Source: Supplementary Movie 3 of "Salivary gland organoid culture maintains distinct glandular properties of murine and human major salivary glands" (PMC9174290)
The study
The authors grow organoids (three-dimensional mini-organs in Matrigel) from mouse and human major salivary glands and test which cell types they contain and whether they respond to signals that act on the gland in the body.

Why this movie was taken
It is part of the functional tests on human submandibular gland organoids, kept in a differentiation medium. The label VIP means vasoactive intestinal peptide, a neurotransmitter that acts on salivary glands; the methods give 200 nM. Companion movies use carbachol and isoproterenol. This is a single-panel brightfield view from an inverted microscope, with no fluorescent marker, so only shape, size and light/dark texture can be read. Several organoids are in the field, some out of focus. The methods say organoids were recorded for 1 h immediately after adding the compound, in live imaging solution preheated at 37 °C; no clock is printed and the frame interval is not stated. Scale bar 100 µm.

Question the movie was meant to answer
Do human submandibular gland organoids change in appearance after VIP is added, and if so, how, and do all of them behave alike?

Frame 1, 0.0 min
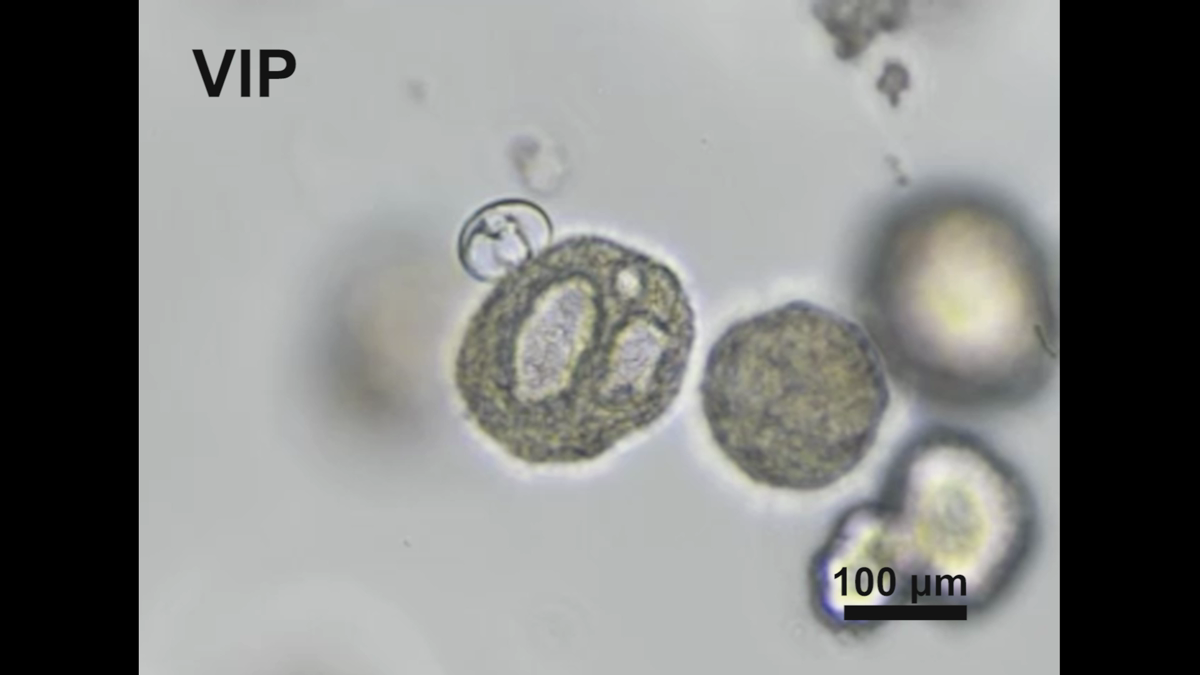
Each organoid is a closed ball of human submandibular epithelium in which, where a cavity has formed, cells normally turn their apical, secreting side inward and their basal side toward the gel. In the gland, parasympathetic nerves release VIP alongside acetylcholine. VIP receptors (VPAC1/2) couple mainly through Gs to raise cAMP [PMC3499705], which promotes protein exocytosis and can open CFTR, so that chloride and bicarbonate enter the lumen and water follows by osmosis. A sealed organoid has no duct to drain it, so net secretion should widen its lumen and stretch its wall over minutes. The experiment asks whether these cells still have that pathway.

At the start, the central organoid, roughly 190 µm across, holds two large lumens and a small round one, separated by epithelial septa and enclosed by a thick, dense wall, so its cells are not visibly stretched. Its neighbour, about 150 µm across, shows no open lumen; it may be solid, or its cavity may be collapsed or out of the focal plane. Paler centres in the out-of-focus organoids suggest cavities but do not prove them. The clear, thin-walled sphere against the central organoid could be a cyst or a non-cellular bubble. Recording began just after VIP was added, so this frame is the reference for later change and not a true pre-VIP baseline; a single frame cannot show whether a response has begun.

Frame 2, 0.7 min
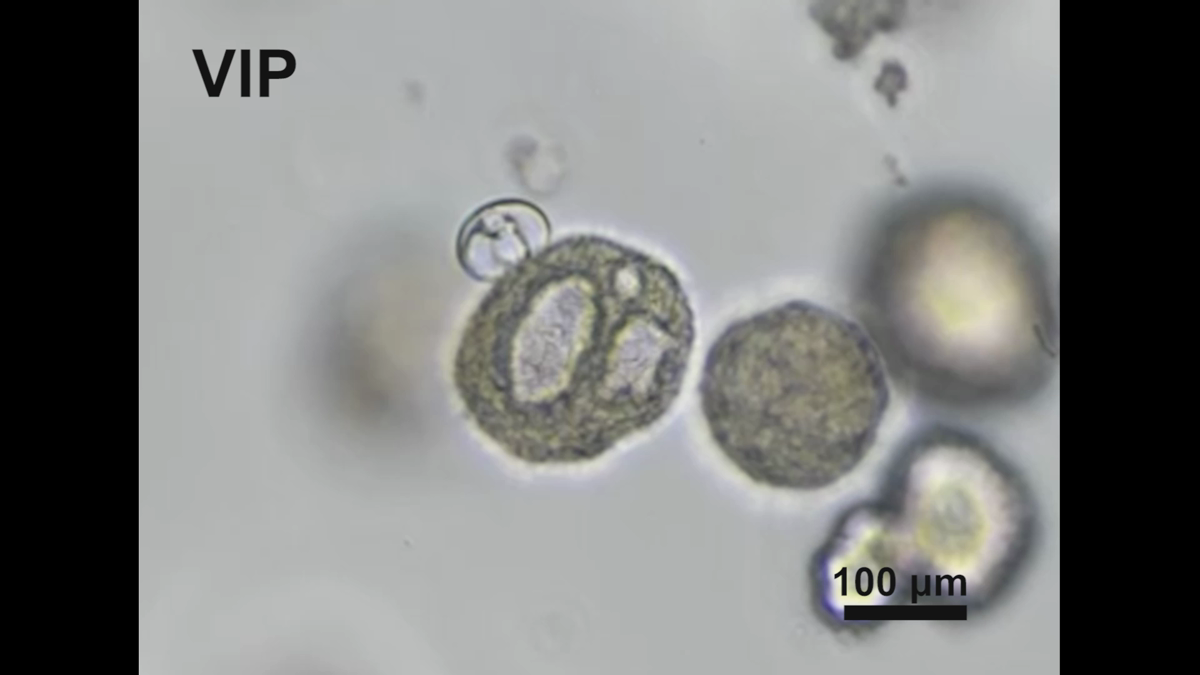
The central organoid is probably already secreting into all its cavities. Its largest lumen lengthens and widens by about 3% and gains roughly a tenth in visible area, and the second and small round lumens enlarge by a similar proportion. The outer contour hardly moves, by less than 0.5% in diameter, because a small added volume spreads over a larger ball and the thick wall can thin a little to make room. The septa hold. The neighbour keeps its size and dense texture and opens no cavity, so a change of scale across the field is excluded; a small focus shift could still alter the lumen outlines, and continued growth is needed to confirm filling.

If this is VIP acting, the peptide has already crossed the gel to basal receptors, cAMP has risen and channels have opened. Lumen volume reports only accumulated fluid, so those steps must have begun earlier. Because the true frame interval is unknown and no pre-addition frame is shown, this start cannot be used to judge how fast the pathway works, and growth that began before VIP is not excluded.

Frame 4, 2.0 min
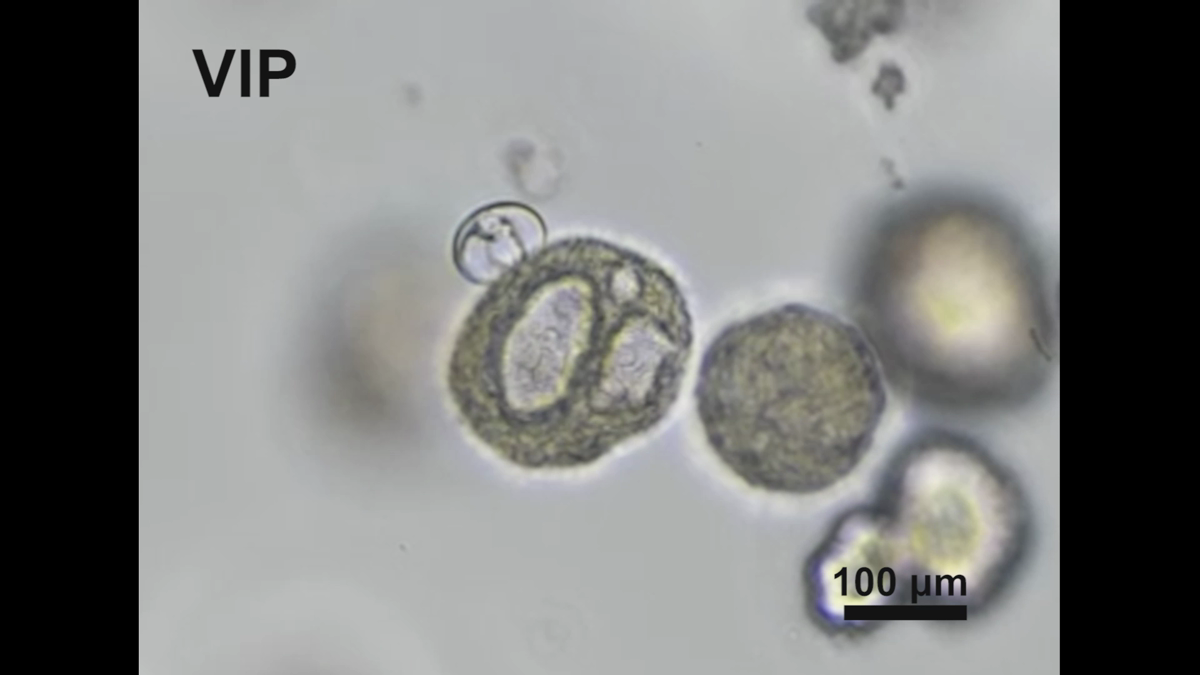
The central organoid keeps filling, and all three of its cavities take part. Its largest lumen has grown by several micrometres in both length and width, about 15% in visible area, and its edge is smoother and rounder, as expected when fluid pressure pushes the lining outward. The second and the small round lumen gain a similar proportion, while the septa between them hold. The organoid's outer contour has grown by about 1.5% in diameter, less than the lumens relative to their size, because the added volume spreads over a larger ball and the thick wall can thin slightly to make room.

This fits cAMP-driven anion secretion with water following, though the movie cannot show which channels act. A small focus shift could also alter a lumen's outline, but growth in three cavities together with the outer contour makes that less likely.

The dense neighbour keeps its size to within about 1% and opens no cavity, so the visible response is not shared. It may lack a connected lumen, or may respond without a change that brightfield can show.

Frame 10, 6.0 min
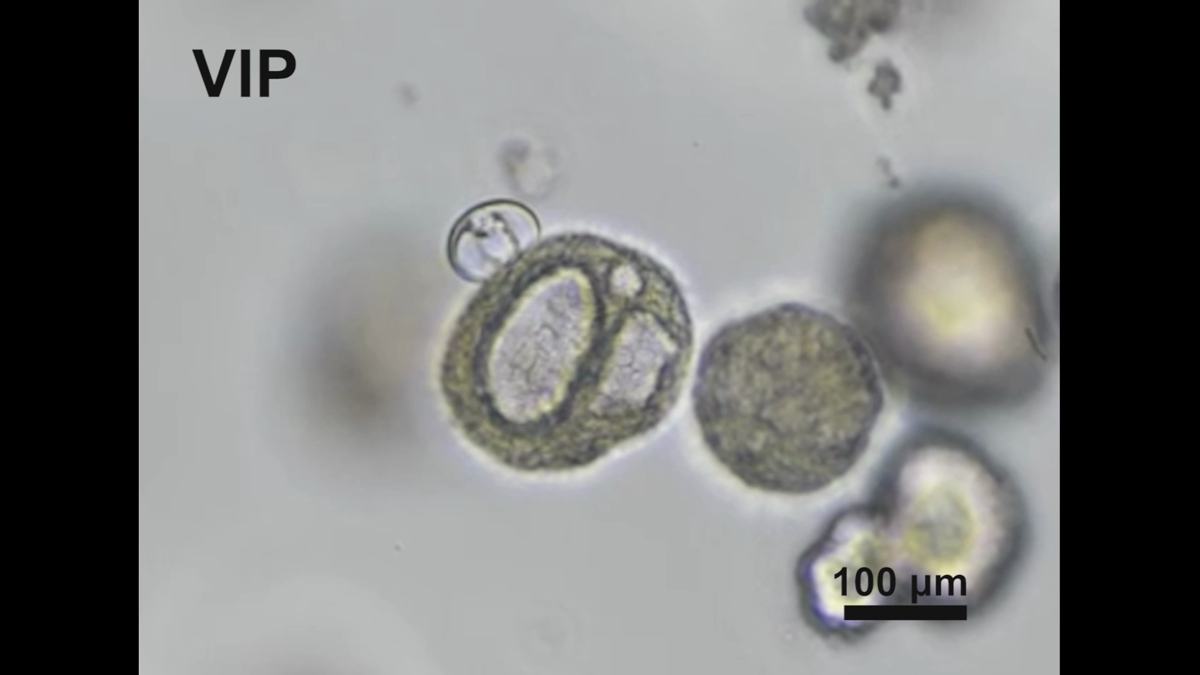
The central organoid keeps filling its main cavity, which makes net secretion the best reading and the focus-shift alternative raised earlier less likely. Its largest lumen widens steadily, from about 57 to 68 µm across, and lengthens from about 113 to 130 µm, so its visible area grows by roughly a third. The whole organoid gains about 3% in diameter, so water must be entering from outside; cells shrinking to make room could not do this alone. The wall beside the large lumen thins noticeably, suggesting that its cells are being stretched or flattened under fluid pressure.

The second lumen grows by about 15% in visible area and the small round one by about a tenth, both less than the largest, and the septa hold. The cavities may therefore be separate, with different secreting surfaces or wall stiffness.

The dense neighbour keeps its size and texture, which argues against general osmotic swelling of the cells. Sustained cAMP-driven anion transport probably powers the filling, but without an untreated control here, the link to VIP remains inferred.

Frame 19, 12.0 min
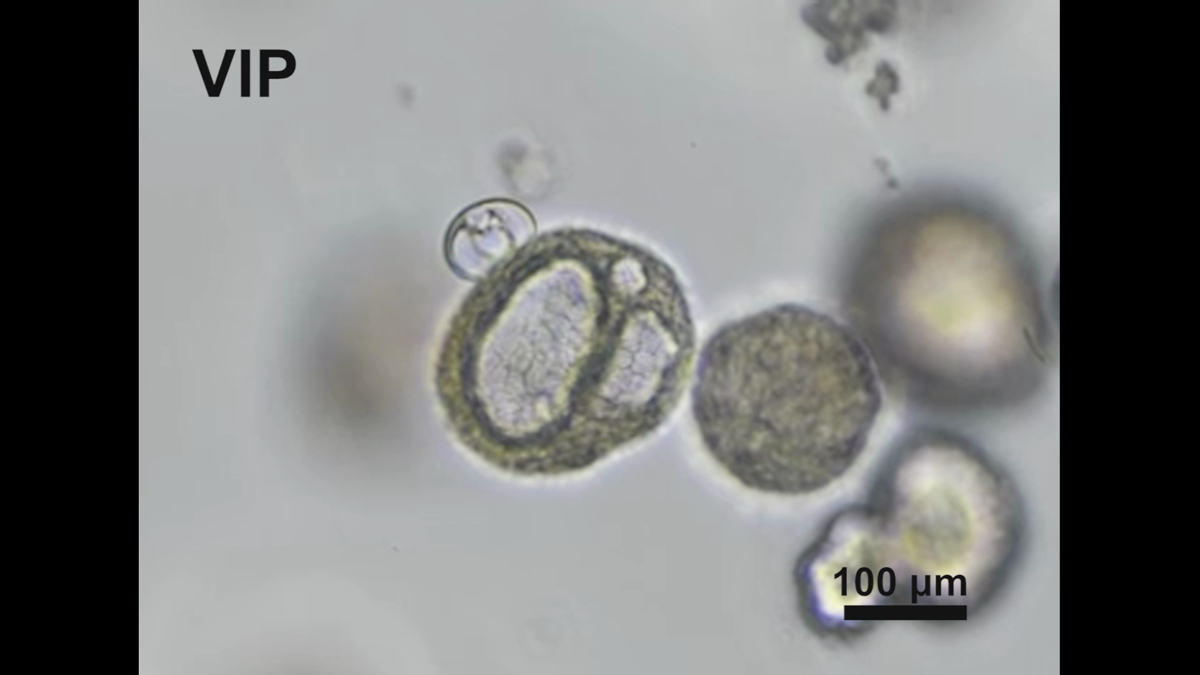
The central organoid is still secreting more fluid than it loses, and the filling is gradual, with no sudden collapse to suggest that its epithelial seal has failed. Its largest lumen gains roughly another 30% in visible area, and the whole organoid about 3% in diameter, carrying the attached clear sphere outward. Continued water entry from outside is therefore still needed.

The outer wall beside this lumen thins further. A fine polygonal mesh is now clearer across both large lumens. It probably shows the borders of lining cells seen face on, becoming easier to resolve as the cells flatten and overlap less, although a small focus change could contribute.

The small round lumen gains about a quarter in visible area, nearly keeping pace with the largest, while the second lumen gains well under a tenth and the septa persist. This supports unequal filling or compliance among the cavities. The dense neighbour remains unchanged, so the visible response is still not shared.

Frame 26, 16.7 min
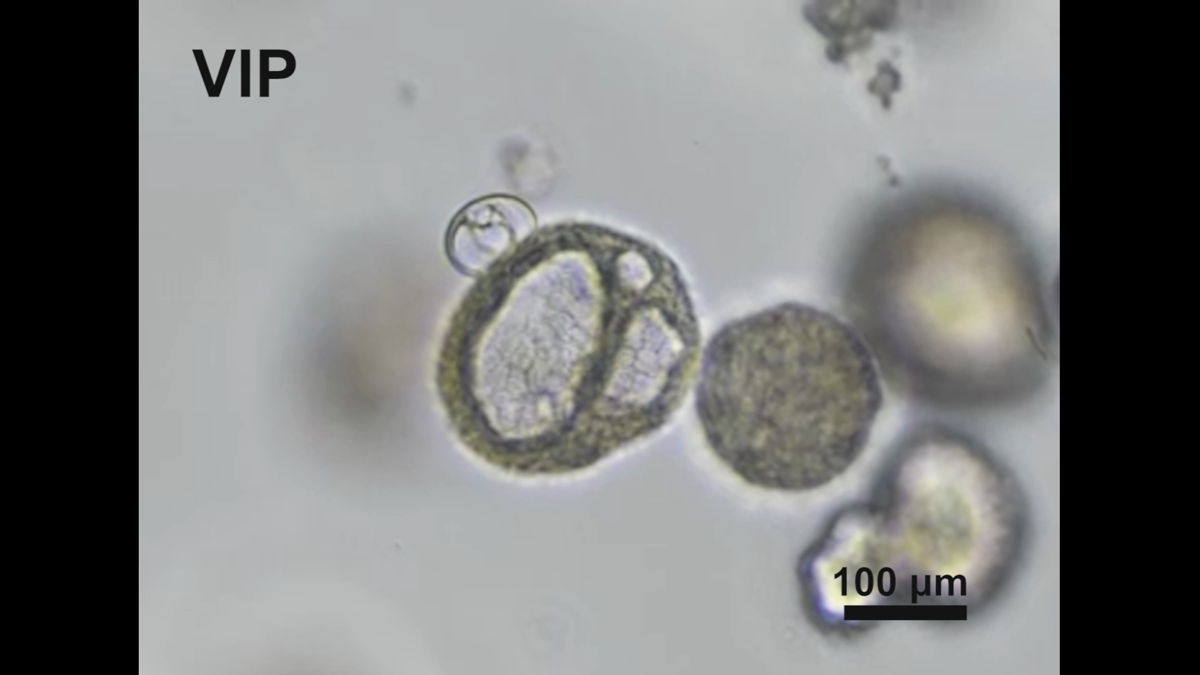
The central organoid is still accumulating fluid, so its epithelium remains sealed and secretion still exceeds any loss. Its largest lumen gains nearly another fifth in visible area, lengthening from about 149 to 163 µm and widening from about 79 to 85 µm, while the wall toward the clear sphere thins a little more. The whole organoid widens by about 2%, closing most of the narrow gap to its dense neighbour.

The outer diameter grows slightly more slowly than in the previous interval, about 0.8 against 1.1 µm per minute, but the lumen's visible area grows at about the same rate. A larger ball needs more fluid for each micrometre of diameter, so this gives little reason to think that secretion itself has weakened.

The small and second lumens look at most marginally fuller, and the septa still hold, so the lumens have not visibly merged. The cell-border mesh persists across the large lumens, consistent with a stretched but intact lining. The neighbour stays dense, opens no cavity and does not enlarge, so the response remains unshared.

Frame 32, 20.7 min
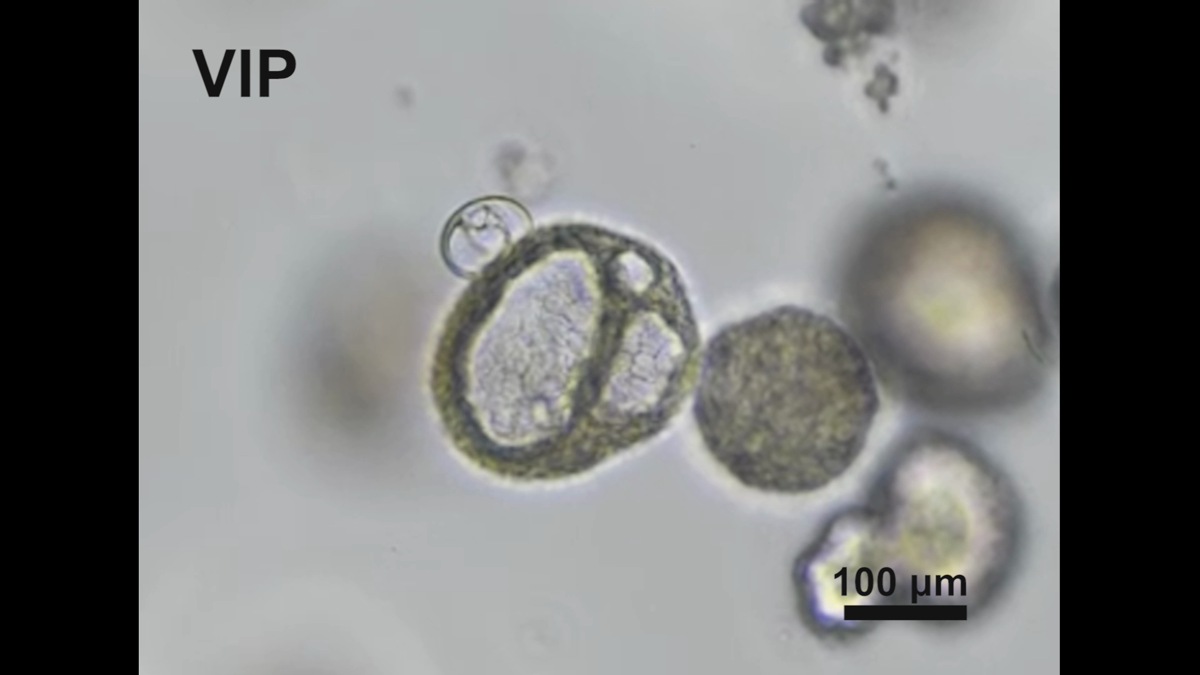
The central organoid keeps secreting into its cavities at a steady rate. Its diameter gains about another 2%, near 1 µm per minute, and its largest lumen about 10% in visible area, again with no abrupt loss of volume. There is no sign yet of a balance between secretion and leak or wall tension.

The second lumen now joins in more clearly, also gaining about a tenth, and its polygonal mesh is sharper. This strengthens the idea that the mesh is the borders of lining cells spread under pressure, although a small focus drift could help. Both large cavities probably receive secretion, with stiffness or secreting area setting how fast each widens. The septum persists, so they have not visibly merged.

The swelling organoid now appears to meet its dense neighbour, which does not measurably enlarge, so the difference between them continues.

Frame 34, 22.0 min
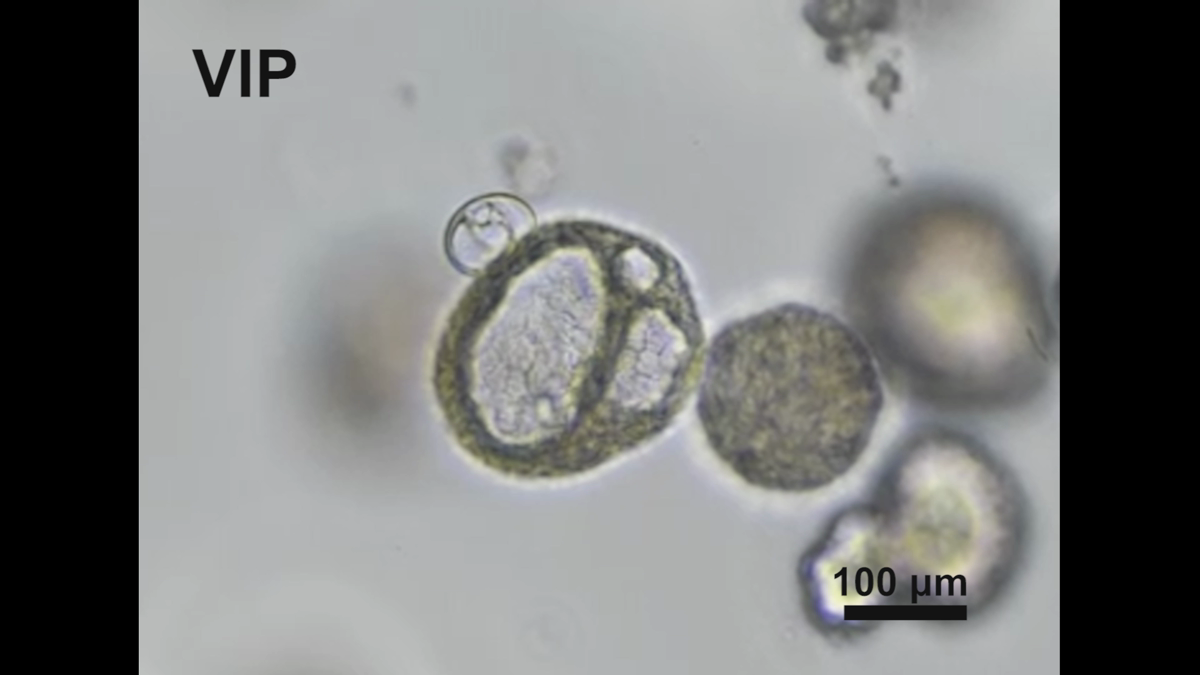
The central organoid is still filling. Its diameter gains about 0.7% and keeps climbing at about 1 µm per minute, the pace of the last interval, while the largest lumen gains only about 1% in visible area, too little to measure well over so short a time. The septa and small round lumen persist, so the epithelium remains sealed, with no leak large enough to shrink the cavities. Secretion therefore still exceeds loss, and nothing here suggests that it has begun to balance leak or wall tension.

The polygonal mesh also persists across the large cavities, consistent with a lining that stays spread and intact. The dense neighbour neither enlarges nor opens a lumen. All the organoids and the debris shift together, which is field drift, so the slight displacement of the neighbour does not show that the swollen organoid is pushing it.

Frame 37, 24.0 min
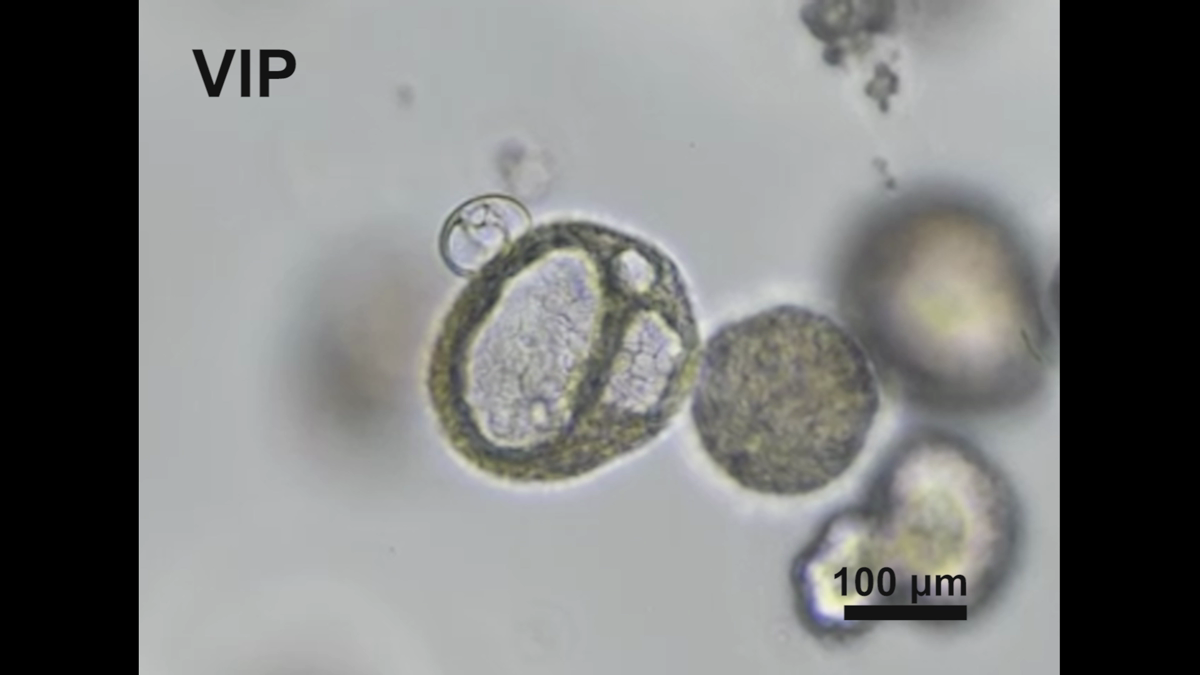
The central organoid keeps filling, perhaps a little more slowly. Its outer diameter gains about 0.7%, or 0.7 µm per minute against about 1 µm per minute before, and its largest lumen lengthens and widens by about 1%, gaining some 3% in visible area. Over only two minutes this difference in rate is small, so an easing of filling is possible but not established, and net secretion clearly continues. The second and small lumens, the septa and the cell-border mesh all persist, so the stretched lining still holds a seal and the cavities have not visibly merged.

The dense neighbour stays about 150 µm across, with no open lumen. It shifts in the same direction as the central organoid, and the lobed organoid beyond it shifts slightly further the same way. This fits drift with some uneven movement of the gel, and not a push from the swollen organoid.

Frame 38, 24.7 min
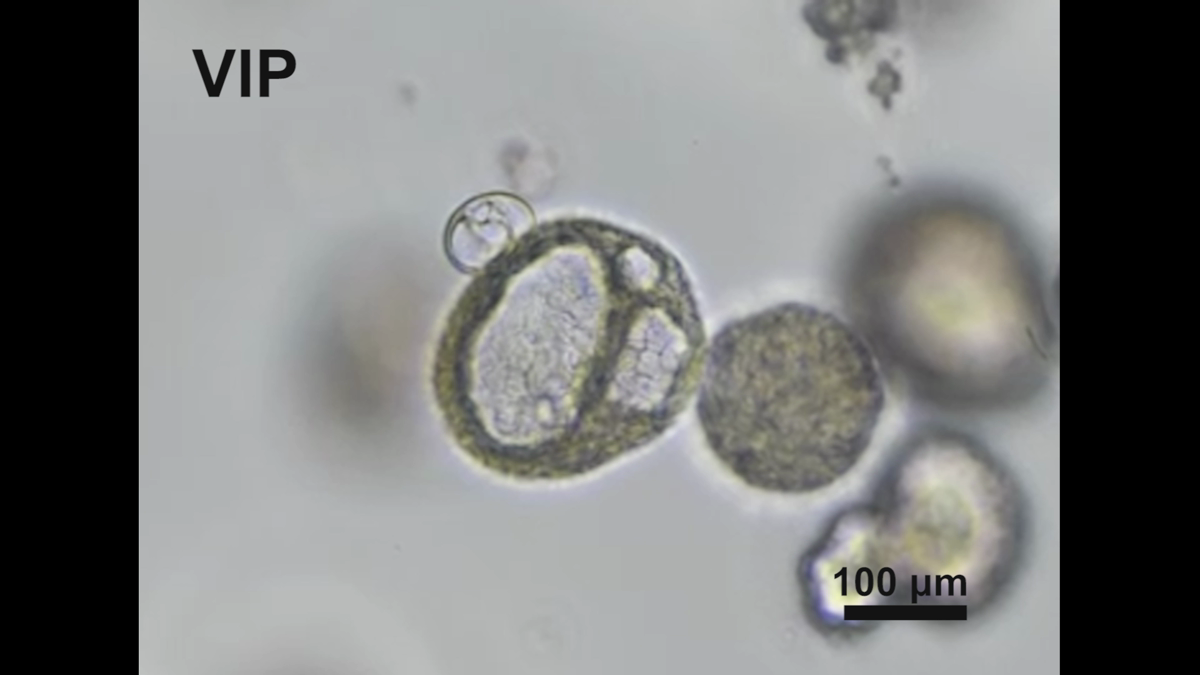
The central organoid holds its fluid, with no resolvable filling or loss over this short interval. Its diameter and both large lumens stay the same to within about 1%, and the small lumen, septa and cell-border mesh persist, so the stretched epithelium still forms a seal. At the recent slow rate, real growth would be too small to detect in under a minute. The result therefore neither supports nor weakens the idea that filling is easing, and it cannot tell weak secretion from a balance with leak or wall tension.

The dense neighbour also stays about 150 µm across, with the same texture and no open lumen, so it still gives no visible response. The largest difference between the frames is displacement: organoids and debris move in the same general direction, and the pair beyond the neighbour moves slightly further. This again fits drift with uneven movement of the gel, and shows no cell behaviour.

